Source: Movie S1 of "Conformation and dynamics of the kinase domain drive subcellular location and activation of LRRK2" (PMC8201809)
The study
The authors ask how the kinase domain, disease mutations and kinase inhibitors affect the conformation, activity and location in cells of LRRK2, using live imaging, kinase assays, hydrogen-deuterium exchange and simulations.

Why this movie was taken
It follows the protein over time in live cells treated with MLi-2, a high-affinity, specific LRRK2 kinase inhibitor (100 nM in the matching figure). HEK293T cells transiently express full-length LRRK2 with the G2019S mutation, tagged with YFP (shown green; brightness reports where the protein is and how much). Other movies cover inhibitor washout and wild-type LRRK2. Single panel, confocal; the matching figure uses maximum-intensity projections. The printed clock runs from 0 to 2 h 05 min over 26 frames, about 5 min apart (the figure legend says every 11 min). In the figure, t = 0 is before MLi-2; the exact moment of addition in this file is not stated. The coloured bar at lower right is a time indicator. No scale bar is visible in the frames.

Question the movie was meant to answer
Does the distribution of LRRK2-G2019S in the cells change after MLi-2 is added, and if so when and in what form?

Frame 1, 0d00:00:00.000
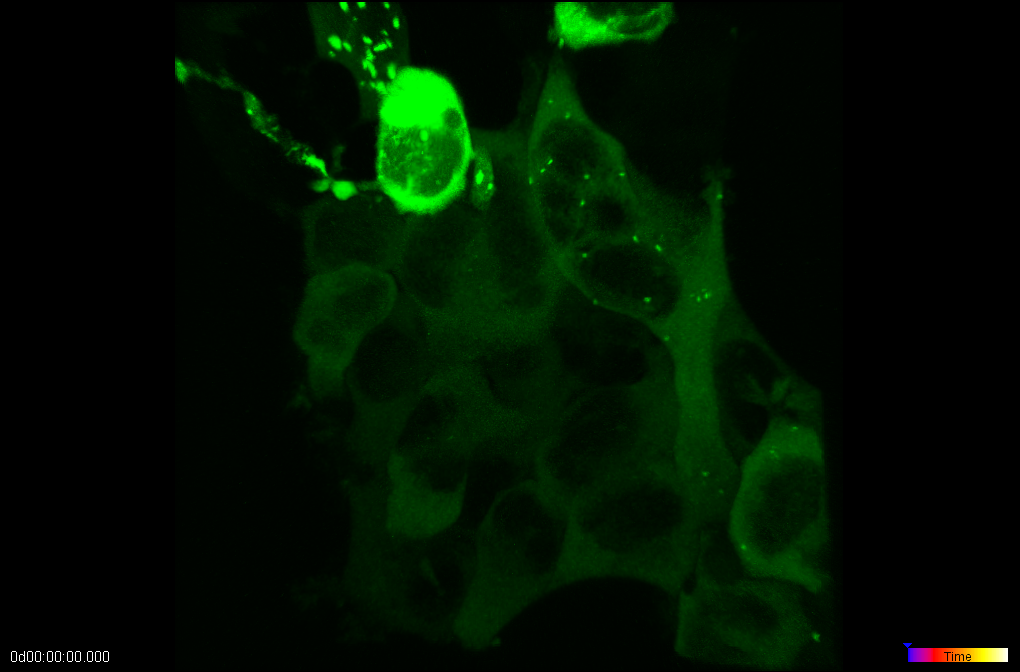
These HEK293T cells carry YFP-tagged LRRK2-G2019S, a large protein that pairs a Roc-COR GTPase with a kinase and ends in a WD40 domain. Other work shows that LRRK2 phosphorylates Rab GTPases on membranes, while much of the pool stays cytosolic, partly held there by 14-3-3 proteins bound to its phosphorylated N-terminal region. G2019S alters the DYG motif at the start of the activation loop and raises kinase activity. MLi-2 occupies the ATP pocket, blocking catalysis but favouring a closed, active-like kinase conformation. The experiment therefore asks whether changing the kinase's shape, without its activity, changes where the whole protein goes; microtubules are a known possible destination.

At the start, LRRK2 is mostly dispersed: in most cells YFP fills the cytoplasm smoothly and leaves the nuclei as dark ovals, with no filament network. A few cells also hold small puncta, which could be vesicle-associated protein or small assemblies; the label alone cannot say. Expression varies widely, as expected from transient transfection. One rounded cell is so loaded that its signal saturates, and a neighbour contains bright clumps and short rods, probably overexpression aggregates. Because these exist already, the moderate expressers are the fairer test of the drug.

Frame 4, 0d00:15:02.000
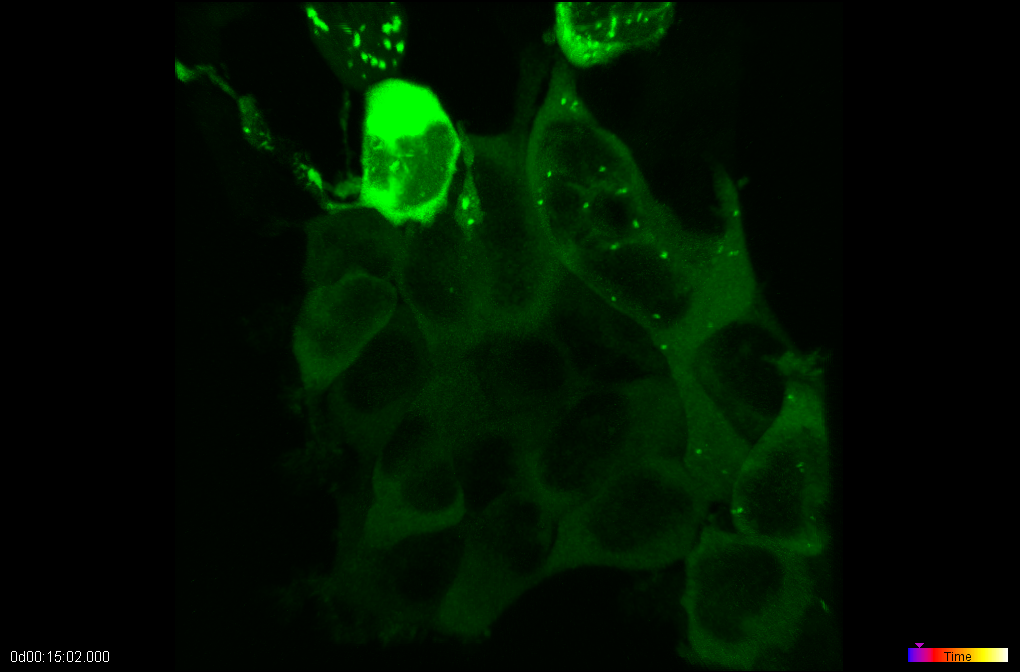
LRRK2-G2019S stays mainly in its dispersed cytosolic pool through these 15 minutes: the moderate and weak expressers keep smooth YFP around dark nuclei, and no filament network has formed. If MLi-2 is already present, binding has not yet produced a visible relocation; if it was added only recently, or not yet, this is still baseline.

The puncta in the brighter cell with several nuclear profiles persist but change position from frame to frame without a clear rise in number, so they are probably mobile vesicles or small assemblies. Faint strands between those nuclear profiles could be early filaments, but thin cytoplasm squeezed between them is as likely, since similar strands were there at the start.

The overloaded cell's internal streaks rearrange, and the bright cell at the upper edge shows more clumps and rods as more of it enters view. Neither is good evidence of a drug response, because the cells are also crawling and reshaping.

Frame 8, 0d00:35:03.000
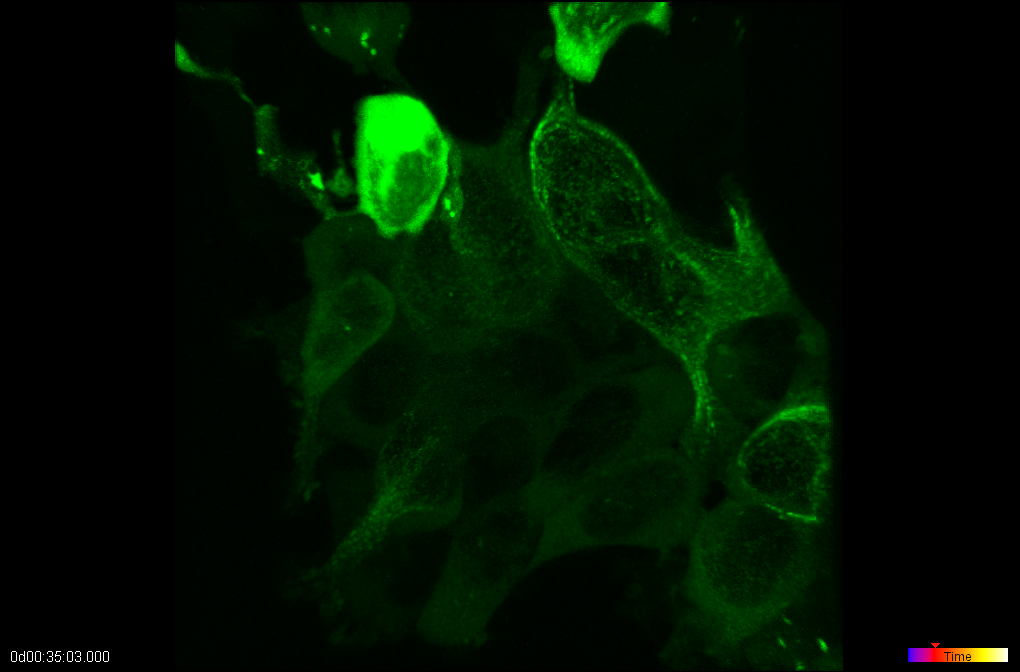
LRRK2-G2019S has left its dispersed cytosolic pool and is assembling onto filaments. Cytoplasm is still smooth at 20 minutes; by 25 it turns grainy in several cells, and by 35 the large multinucleate cell carries a fine mesh around its nuclei and bundles running into its processes. The cell at the right edge gains a bright filamentous rim, and a dimmer one gains a fan of fibres converging on a process.

This layout fits microtubules, though no tubulin marker confirms it. The multinucleate cell's total signal barely changes while the smooth YFP between filaments thins, so existing protein is probably redistributing. MLi-2 is probably acting by now: in other work it promotes LRRK2 filaments on microtubules with a closed kinase (PMC9758056), and LRRK2 inhibitors also release 14-3-3 (PMC3631100).

Assembly also has a focal form. The large dim cell gains one bright dot by 15-20 minutes and the moderately bright cell beneath the overloaded one by 25, while their cytoplasm is still diffuse; one lasting dot per cell suggests the centrosome, unmarked here. In the overloaded cell's clump-bearing neighbour, about eleven clumps at 15 minutes fall to four, so older assemblies may be dissolving or coalescing, although they also move in and out of view.

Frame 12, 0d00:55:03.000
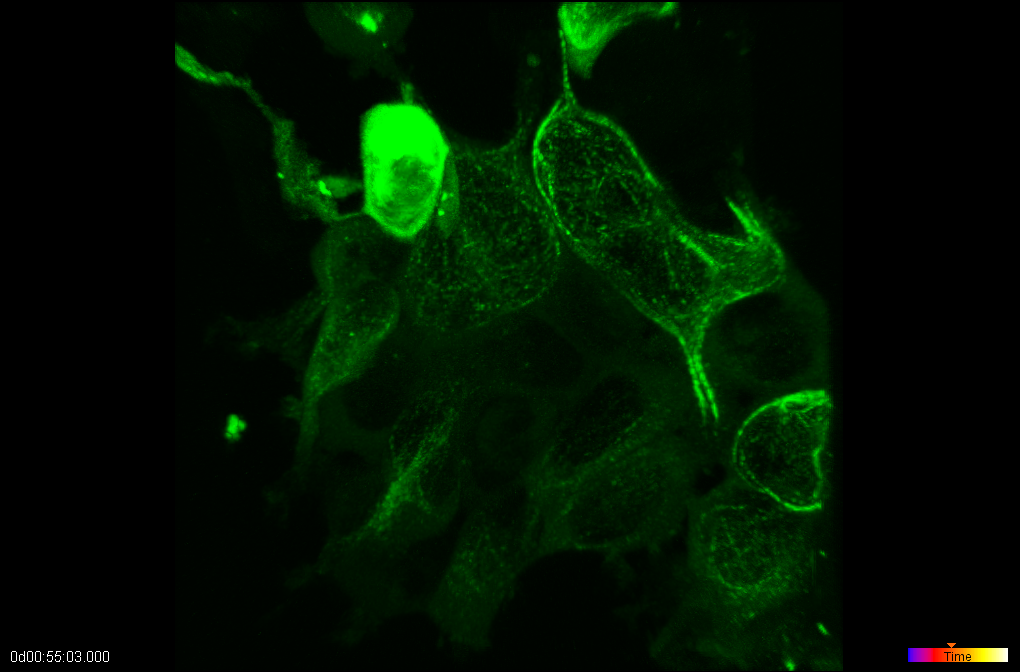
LRRK2-G2019S assembly is now spreading to cells that lagged and consolidating in those that began first. The large, dim cell beside the overloaded one goes from fine grain to many short filament segments, clear by 45-50 minutes. The cell at the lower right builds a mesh around its nucleus, and weak expressers in the middle of the cluster gain speckle and faint fibres by 50-55. Low expression therefore seems to delay assembly more than prevent it. The moderately bright cell beneath the overloaded one, diffuse except for its single dot, gains its first streaks only at 45-55 minutes, so expression level is not the only influence.

In the multinucleate cell, bundles in the processes become brighter and more continuous, as expected if LRRK2 keeps adding to occupied microtubules. The broken segments in dimmer cells probably reflect patchy, cooperative coating of the lattice.

The clump-bearing cell at the upper edge now holds one enlarging focus with a faint halo of rays, its scattered clumps nearly gone by 45 minutes. Protein may be gathering at the microtubule-organising centre, though part of the cell lies out of view. The overloaded cell has curved streaks around its nucleus, but similar ones were there before any cell responded, so they are not evidence of a drug response.

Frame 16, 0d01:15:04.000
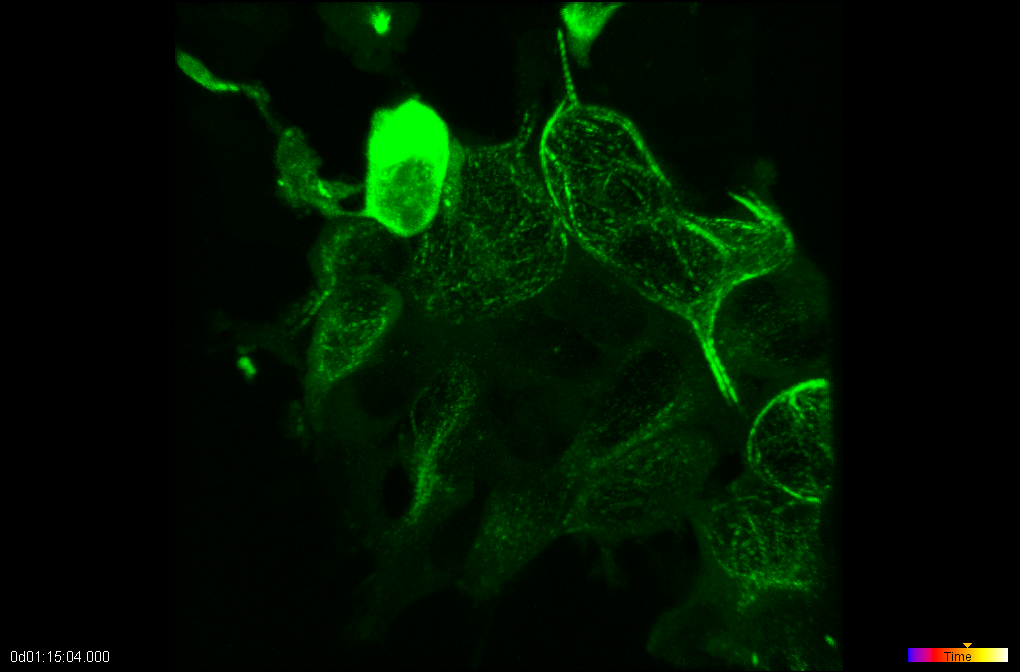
LRRK2-G2019S is now mostly consolidating on filaments, while the last lagging cells join in. The moderately bright cell beneath the overloaded one, only grainy at 55 minutes, has curved fibres around its nucleus by 60-65 and a coarser set of bright segments by 75. It was delayed rather than resistant. The dim cell wedged between it and the overloaded cell, merely speckled at 55 minutes, lays down a bright band along its outer flank by 65-75. The very dim cell beside the multinucleate one also gains fine speckle and short fibres.

In the large dim cell and the lower-right cell, fine grain gives way to longer, better aligned segments. The multinucleate cell likewise shows longer arcs around a nucleus against darker cytoplasm. This coarsening fits cooperative growth, with LRRK2 adding beside LRRK2 already on a microtubule; gathering of coated microtubules into bundles could contribute, and the two strands in the multinucleate cell's lower process have drawn roughly a third closer since 55 minutes. Its other main bundles keep their layout for 20 minutes, so the assemblies are persistent, though subunits could still exchange.

The overloaded cell's streaks have given way to grain, and its response remains unreadable.

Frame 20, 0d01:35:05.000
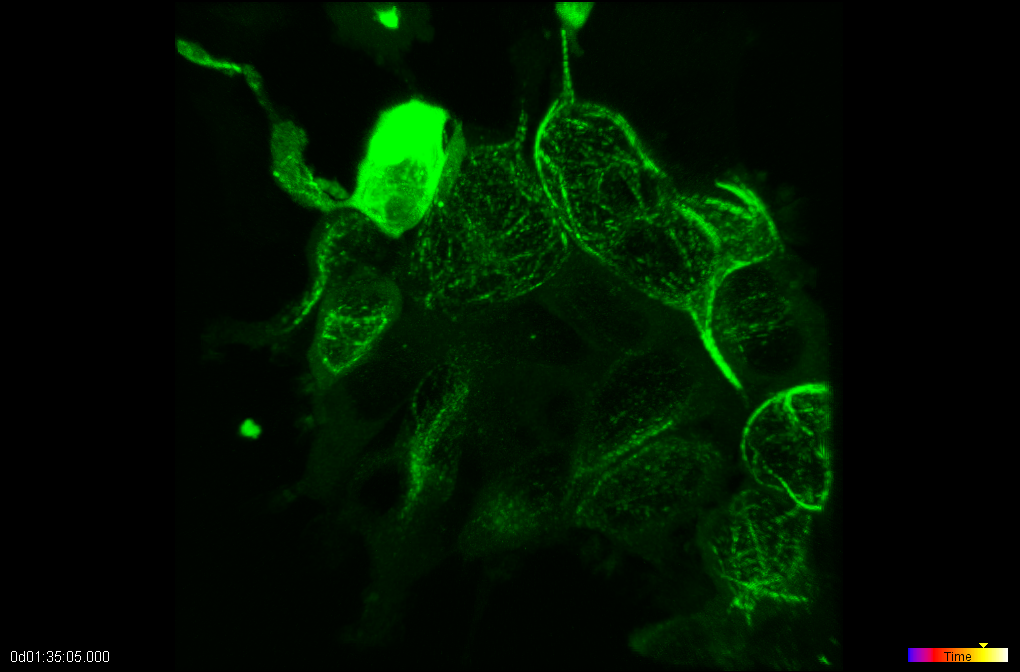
LRRK2-G2019S has few cells left to recruit; instead the filaments already formed are being gathered into fewer, thicker bundles. In the moderately bright cell that lagged, scattered segments become a cross-band by 80-85 minutes and then a bright, near-closed frame, while smooth YFP persists around it. The dim cell wedged above it consolidates its flank band into one continuous bundle. The lower-right cell builds a straight bundle at its base from about 80 minutes.

In the multinucleate cell's lower process, the two parallel strands draw together until the seam between them is largely gone at 90-95 minutes, leaving one thick cable. This strengthens the case that coated microtubules bundle as well as gain LRRK2. In other work on the I2020T mutant in 293T cells, MLi-2 left LRRK2-coated microtubules in closely spaced parallel bundles (PMC13405622). The process also narrows here, so it may press the strands together.

The very dim cell beside it progresses from speckle to parallel short fibres, so even scarce LRRK2 keeps assembling. One weak expresser at the lower edge of the cluster remains mostly hazy and speckled. Streaks return in the overloaded cell by 90-95 minutes, but it is also changing shape, so its response stays unresolved.

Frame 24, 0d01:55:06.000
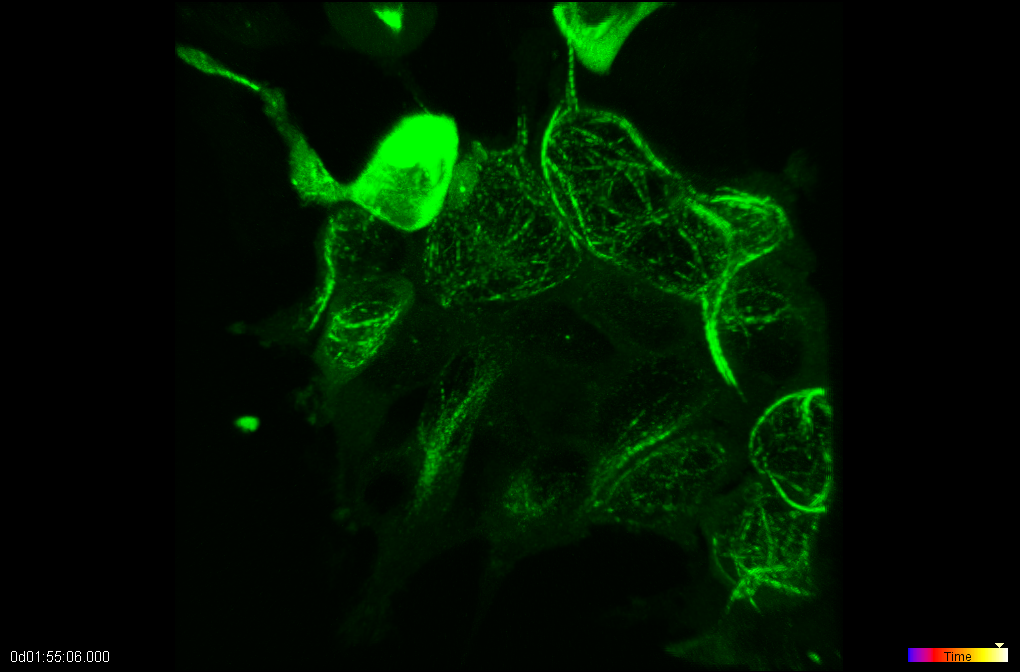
LRRK2-G2019S stays on filaments while these are remodelled: segments lengthen, and bundles bend as the cells change shape. In the multinucleate cell, long, nearly continuous fibres now cross the area around the nuclei. The bundle in its side process, which had pointed outward like a spike, folds over by 110-115 minutes to lie along the cell's edge, and the very dim cell's parallel fibres close into a small ring beside its nucleus by about 105. Such flexible, persistent bundles suit LRRK2-coated microtubules following the cell's outline.

The cable in the multinucleate cell's lower process remains a single bundle over most of its length, curving as the process curves; strands are partly resolved again at 110 minutes and merge by 115. Its lasting union fits bundling, although the narrow process may still hold the strands together. The bright frame in the late-responding cell reshapes into stacked curved bundles.

Weak expressers are still progressing: one gains fibres curving around its nucleus, and the hazy cell at the cluster's lower edge gathers its speckle into a compact patch of short segments. Slow recruitment from a small pool is likely. The overloaded cell remains unresolved.

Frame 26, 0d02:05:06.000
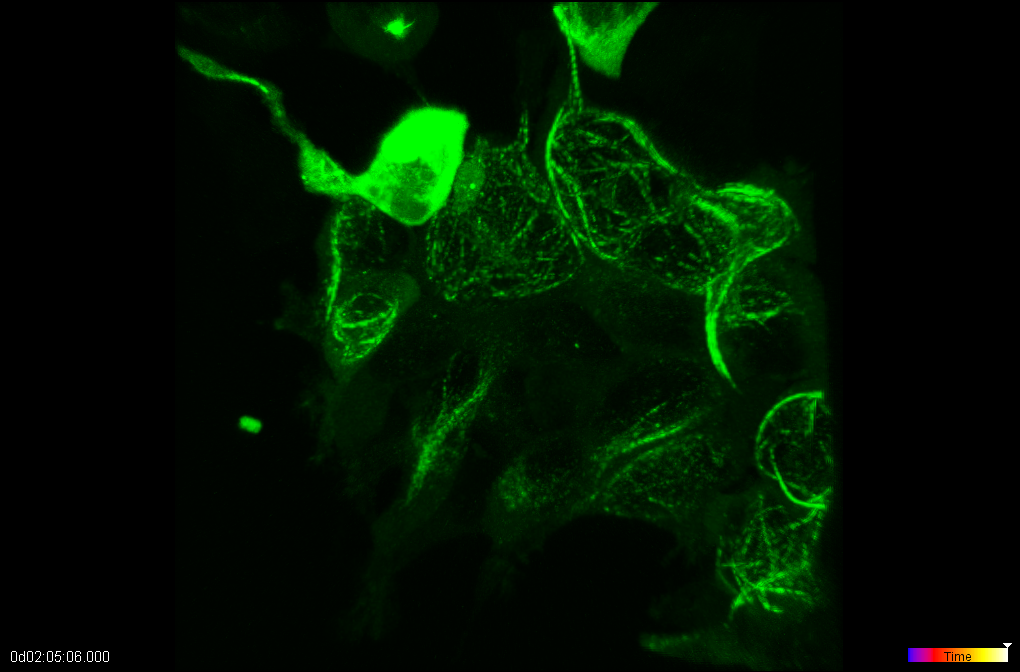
LRRK2-G2019S has settled into a persistent filament-bound state in most expressing cells, with no broad return to the cytosol over these last ten minutes. The multinucleate cell keeps its long fibres and process bundles, and the filamentous rim of the right-edge cell holds its shape. Bundling continues locally: the lower-right cell's mesh becomes thicker crossing strands, a weak expresser's loose fibres narrow into a tighter strand, and the late responder keeps a ring with a crossbar. Coated microtubules are probably being gathered together, although cell movement could also compress them.

Even the weakest responders largely hold on to their assemblies. The hazy cell's patch dims but stays compact, and its neighbour keeps two parallel bundles beside the nucleus while shorter fibres over the nucleus are redrawn; the dimming could be a focus shift or some release of scarce LRRK2. In the cell that began with scattered clumps, LRRK2 remains in a single focus, now with short spikes radiating from it, as expected if filaments meet at the microtubule-organising centre. The overloaded cell again loses its streaks.

Overall, inhibited LRRK2 relocates after a lag, from about 25 minutes on this clock, into lasting filaments. Without tubulin labelling or an untreated control here, microtubule binding and drug causation rest on other work.

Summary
LRRK2-G2019S begins as a largely soluble protein. At 0-15 minutes YFP fills the cytoplasm smoothly around dark nuclei, with puncta in a few cells. Single dots appear in two still-diffuse cells at 15-25 minutes. The cytoplasm turns grainy in several cells by about 25 minutes, and by 35 the multinucleate cell has a mesh and bundles in its processes while the signal between them thins, so existing protein is probably redistributing. Slower cells follow between 45 and 75 minutes. From 75 to 125 minutes segments lengthen, gather and bend with the cells, and most filaments persist, including the small patch in a weak expresser.

The likely mechanism, drawn from other work, is that MLi-2 fills the ATP pocket and holds the kinase in a closed, active-like shape. This favours LRRK2 assembly along microtubules (PMC9758056), possibly helped by dephosphorylation and 14-3-3 release (PMC3631100). Blocking catalysis would thus relocate the whole protein through its conformation. Cooperative addition of LRRK2 to occupied lattice would explain patchy segments becoming longer fibres, and bundling of coated microtubules, seen with MLi-2 on the I2020T mutant (PMC13405622), would explain the thick cables.

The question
Yes: LRRK2-G2019S moves from a diffuse cytosolic pool to filaments and bundles, with the first graininess at about 25 minutes, clear filaments at 35, and most expressing cells involved by 75. The 0, 35 and 75 minute frames show the change; those at 95 and 125 minutes show that it lasts. The movie answers clearly whether, when on this clock, and in what form the distribution changes. It only partly answers whether MLi-2 causes it: the time of addition is unstated, so the true lag is unknown, and there is no untreated control. Two companion movies, uncaptioned, give indirect support: one also starts diffuse and builds filaments, visibly from about 40-50 minutes; in the other, filaments present at the start fade over three hours, as expected for inhibitor washout. Microtubule identity is inferred from layout, and the overloaded cell is unreadable.

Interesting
First, response times differ between cells beyond what brightness predicts: the moderately bright cell beneath the overloaded one lagged some dimmer cells. Cells may differ in stable microtubules, 14-3-3 or LRRK2 phosphorylation. I am fairly confident of the delay, but not of its cause. Imaging with a tubulin marker, then staining the same cells for phospho-Ser935 and acetylated tubulin, would test this.

Second, LRRK2 also gathers at single points. Lasting single dots precede filaments in two cells, and in the overloaded cell's neighbour about eleven clumps at 15 minutes fall to two by 45 and to one enlarging, finally spiky focus from 60. The centrosome is a likely site, with clumps dissolving or being carried there. The dots and the final focus are clear; their identity is a guess, and cell movement or focus could hide some clumps. Photoconverting clumps and co-imaging a centrosome marker would help.

Third, LRRK2 often occupies broken segments, which could mean partial coating or preference for certain microtubules. Segmentation is clear, but its cause is uncertain because fibres also leave the focal plane. Tubulin co-imaging in full volumes, with FRAP, would test coverage and exchange.

